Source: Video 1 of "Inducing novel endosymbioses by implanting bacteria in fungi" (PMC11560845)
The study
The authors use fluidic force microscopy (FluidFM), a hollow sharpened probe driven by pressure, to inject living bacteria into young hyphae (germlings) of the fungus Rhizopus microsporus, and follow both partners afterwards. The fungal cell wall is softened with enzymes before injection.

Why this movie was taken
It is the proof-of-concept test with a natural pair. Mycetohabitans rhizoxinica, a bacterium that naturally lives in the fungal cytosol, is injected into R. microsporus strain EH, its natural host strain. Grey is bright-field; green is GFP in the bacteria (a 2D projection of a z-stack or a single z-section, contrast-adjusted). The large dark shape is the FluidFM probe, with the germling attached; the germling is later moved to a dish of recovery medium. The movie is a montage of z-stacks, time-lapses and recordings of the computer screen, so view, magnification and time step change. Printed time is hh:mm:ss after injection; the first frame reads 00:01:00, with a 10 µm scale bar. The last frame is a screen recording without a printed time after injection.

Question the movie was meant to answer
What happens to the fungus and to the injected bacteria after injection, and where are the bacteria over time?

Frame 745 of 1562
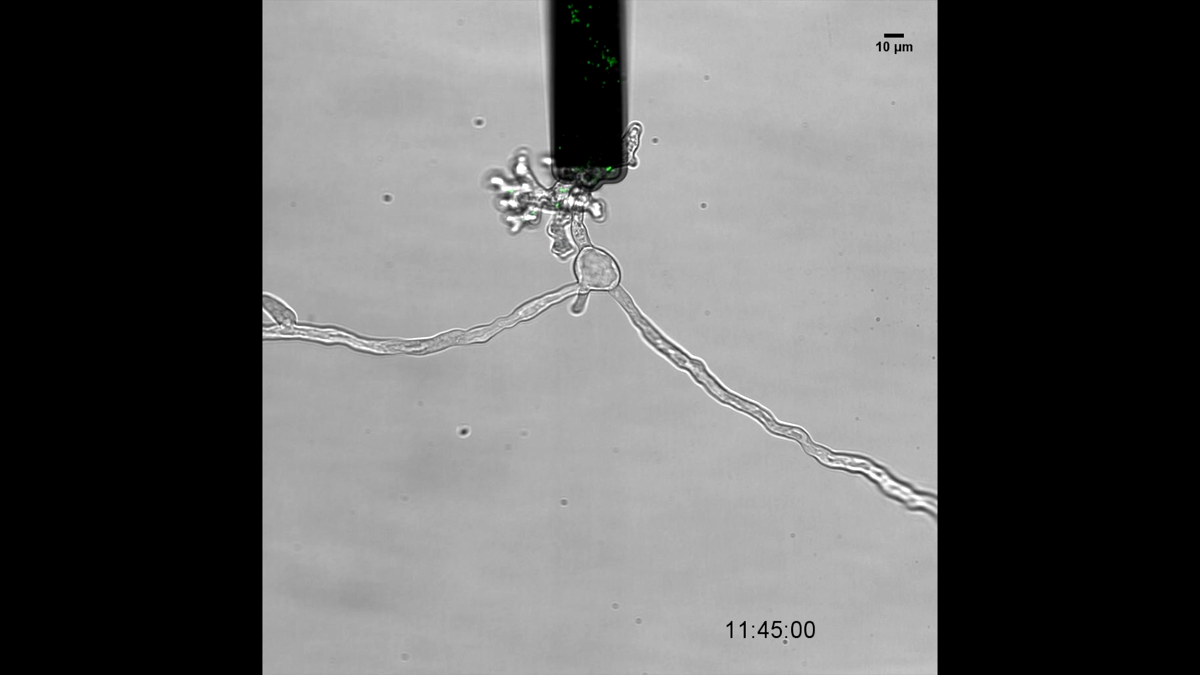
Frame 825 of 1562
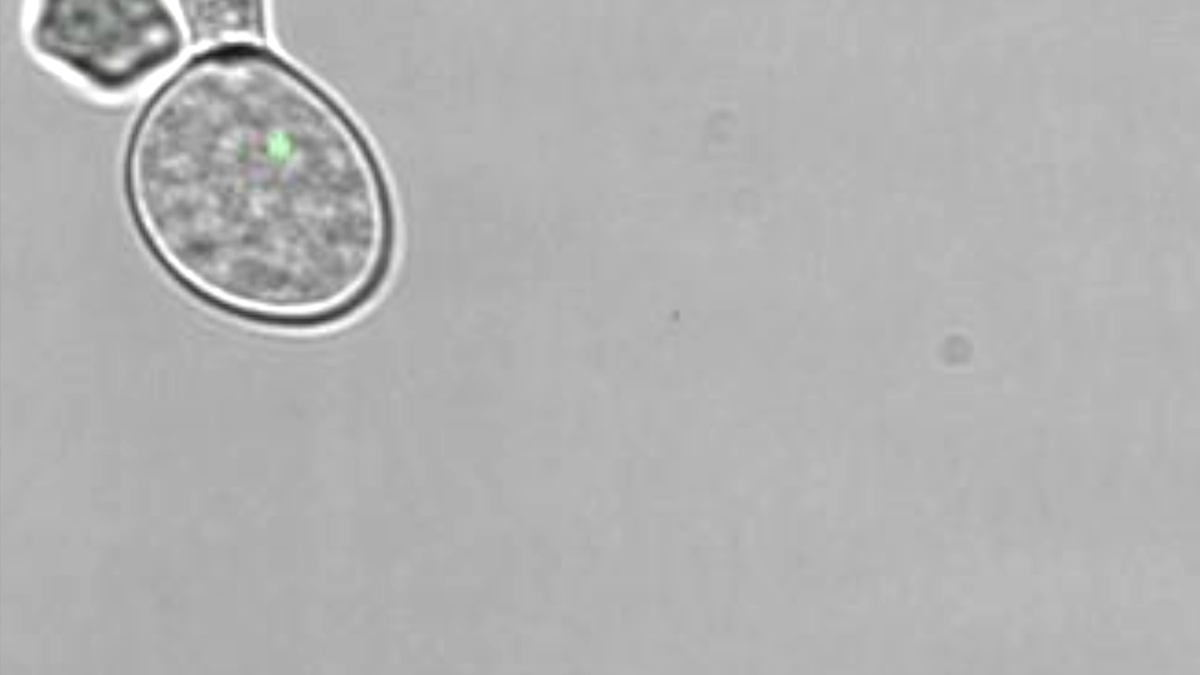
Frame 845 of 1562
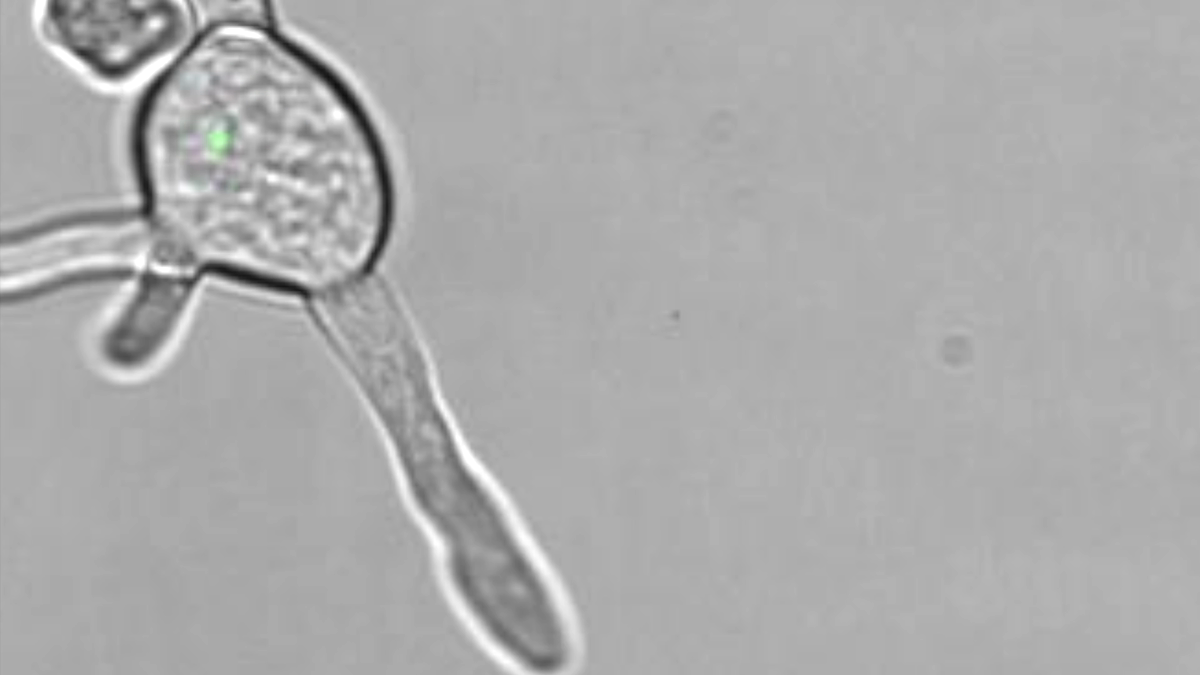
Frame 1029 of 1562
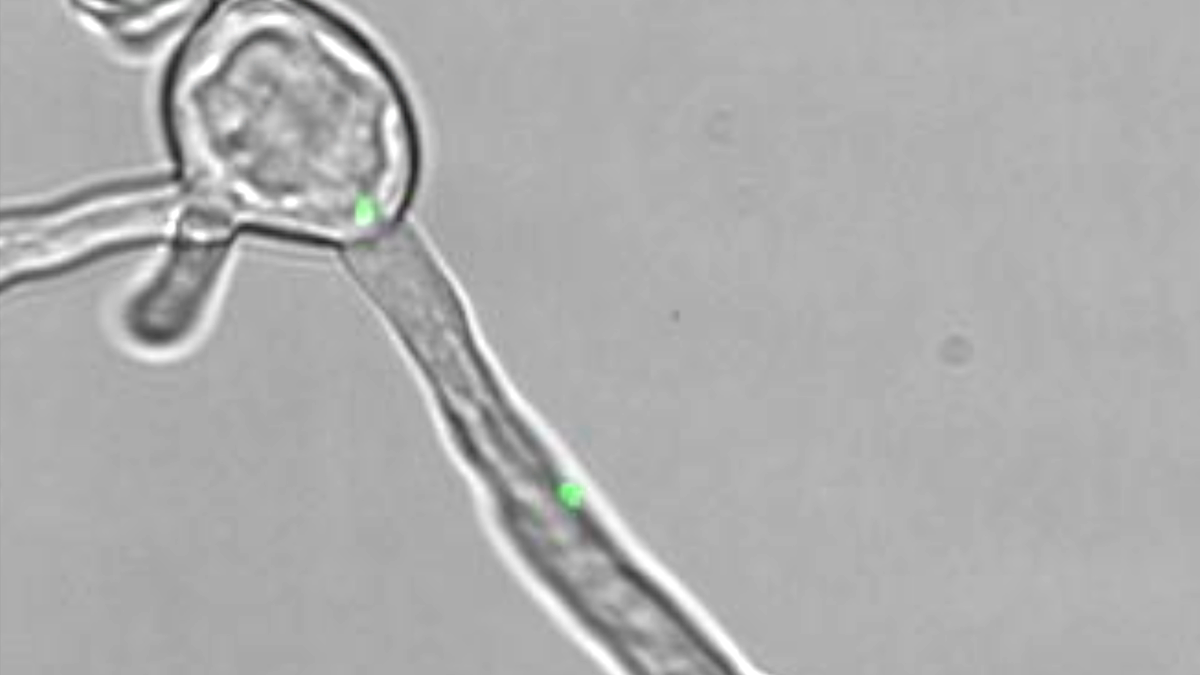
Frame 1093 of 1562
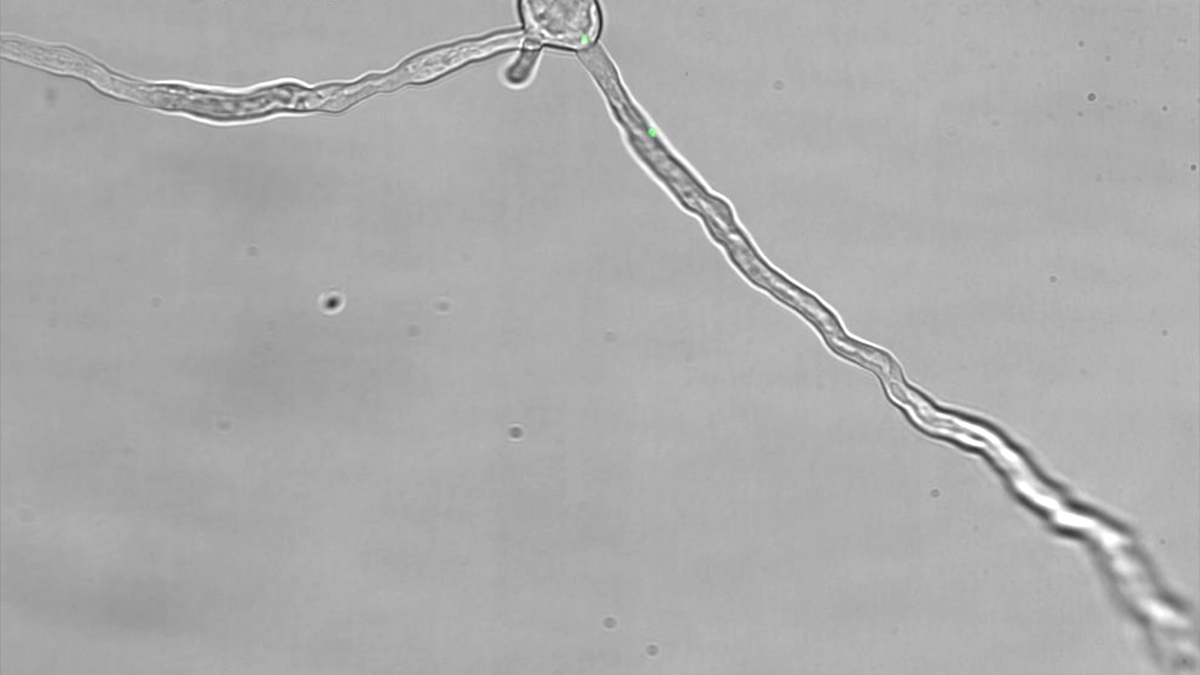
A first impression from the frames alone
One roaming GFP signal brightens about threefold, becomes long and two-lobed, and is replaced by two spots: probable division of an implanted bacterium. Seen: a compact spot at 4:05-4:45 is larger and elongated by 8:45-9:25, then two separate spots appear at 9:35 whose summed GFP matched the elongated signal in my earlier note. Inference: growth and division in the host cytosol is the simplest reading because the septum limits new arrivals. If it is one doubling over most of nine hours, division is slow, as expected if the host restrains its symbiont. Contrast adjustment, focus and two initially clustered cells remain alternatives.

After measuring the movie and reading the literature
Implanted bacterium grows and divides inside fungus
In one fungus, a single glowing spot of implanted bacteria became brighter and longer over five and a half hours and was then seen as two spots, a division that the authors themselves report.

What cannot be settled comes first. The video does not show how many cells one green spot contains, and nothing in it tests whether the fungus slows the bacterium. What remains is one event in one compartment, and the authors already report it.

About 50 minutes after injection a septum appears between the probe-side germling, which holds several bacteria, and its swollen end. Before 04:05 a spot beyond that wall was detected in 59 of 108 distinct frames; 48 showed none and one showed two close objects. The swollen end later grows two hyphae and a side bud, so it is closed only toward the old germling. The bacterium roams and visits the bud at 05:25.

The close-up contains 34 distinct images, 04:05 to 09:35. One main spot is present in 33 and two in the last. Median signal rises from 27,470 to 80,007 and the spot lengthens. The final pair sums to 82,796, inside the 63,759-93,424 range of the five images before it. That argues against a newcomer, and the rise argues against two full-sized cells merely parting.

The rise is weaker than it looks. Against three bright spots at the probe it is 2.0-fold, and against the one that rose most 1.7-fold, although total probe signal is nearly flat and the 18 least clipped points still climb. The two-lobed image at 07:45 is probably motion, since signal falls fourfold ten minutes later. Growth followed by division remains the best reading, at about 85%; two cells joined from the start is the main rival.

The slow-division idea does not stand. The window is 5.5 hours, and signal doubling comes out at 3.1, 4.0 or 5.5 hours depending on the correction. Ralstonia pickettii injected into another strain doubles in about 1.7 hours, but that is a different bacterium, host strain and measure.

The sequence recurs in one of two other movies opened. In Video 7, M. rhizoxinica in strain NH brightens 1.5-fold with flat probe signal, dims again, and is captioned as elongated and divided, with two spots at 07:01. Fig. 2b shows the same in NH. Video 5 shows E. coli forming clusters.

The legend of this movie says the single bacterium 'can be observed to divide within the fungus'. The finding is real and probably correctly read as division, and it is not new.

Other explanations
1) Two cells clustered from the start that later separated (about 9%). For: optical resolution cannot exclude it; the corrected rise can be as low as 1.7-fold; 1 of 108 earlier frames had two objects. Against: compact early spot, rising signal also in the 18 least clipped points, elongation before the split.

2) A second cell arriving from elsewhere (about 5%). For: hyphal tips leave the field from about 06:00; focus can hide a cell (05:45; 48 of 108 frames before 04:05 without a spot). Against: septum toward the germling, no persistent second spot in the visible new growth, final sum in the range of the single spot before it.

3) Rise mostly display or focus while the split is real: a rival for the brightness claim, not for division (about 20% for that part). For: contrast-adjusted display, clipping, 1.9-fold rise in one reference. Against: total probe signal nearly flat and a rise under every correction tried, but only 1.7- to 2-fold in the stricter ones.

4) Host restraint explaining the pace: untested.

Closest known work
PMC11560845 (opened) is the nearest: same movie, same event, stated in its legend. Left as new: only a rough signal-against-time curve for one cell.

PMC12663227 (opened at keyword passages): single R. pickettii cell dividing after FluidFM injection into R. microsporus NH, maximum doubling time about 1.7 h after a lag of up to 6 h. Same method; different bacterium and strain, and measured from voxel volume.

PMC10746252 (opened at keyword passages): MTAL-deficient M. rhizoxinica reach higher density in hyphae, with septa for some mutants; endpoint images, no division timing in those passages.

PMC4166002 (opened at keyword passages): bacterial entry into hyphae; no single-cell division data in those passages.

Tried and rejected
Came out against: correcting for the probe spots lowers the threefold rise to 2.0-fold (sum) or 1.7-fold (worst spot) and lengthens the doubling time to 5.5 h. The early count below the septum is weaker than wished: no spot in 48 of 108 frames. Video 7 signal falls before the captioned division.

Held: least clipped points alone still rise (n = 18); keeping all outlier points changes little; no persistent second spot at a lower threshold.

Rejected: the 07:45 two-lobed image as early division, since signal falls fourfold at once; nine-hour doubling and host restraint, for lack of a comparison. Frozen stretches 946-1009 and 1030-1090 carry no caption. No published M. rhizoxinica intracellular division time among the search results returned.

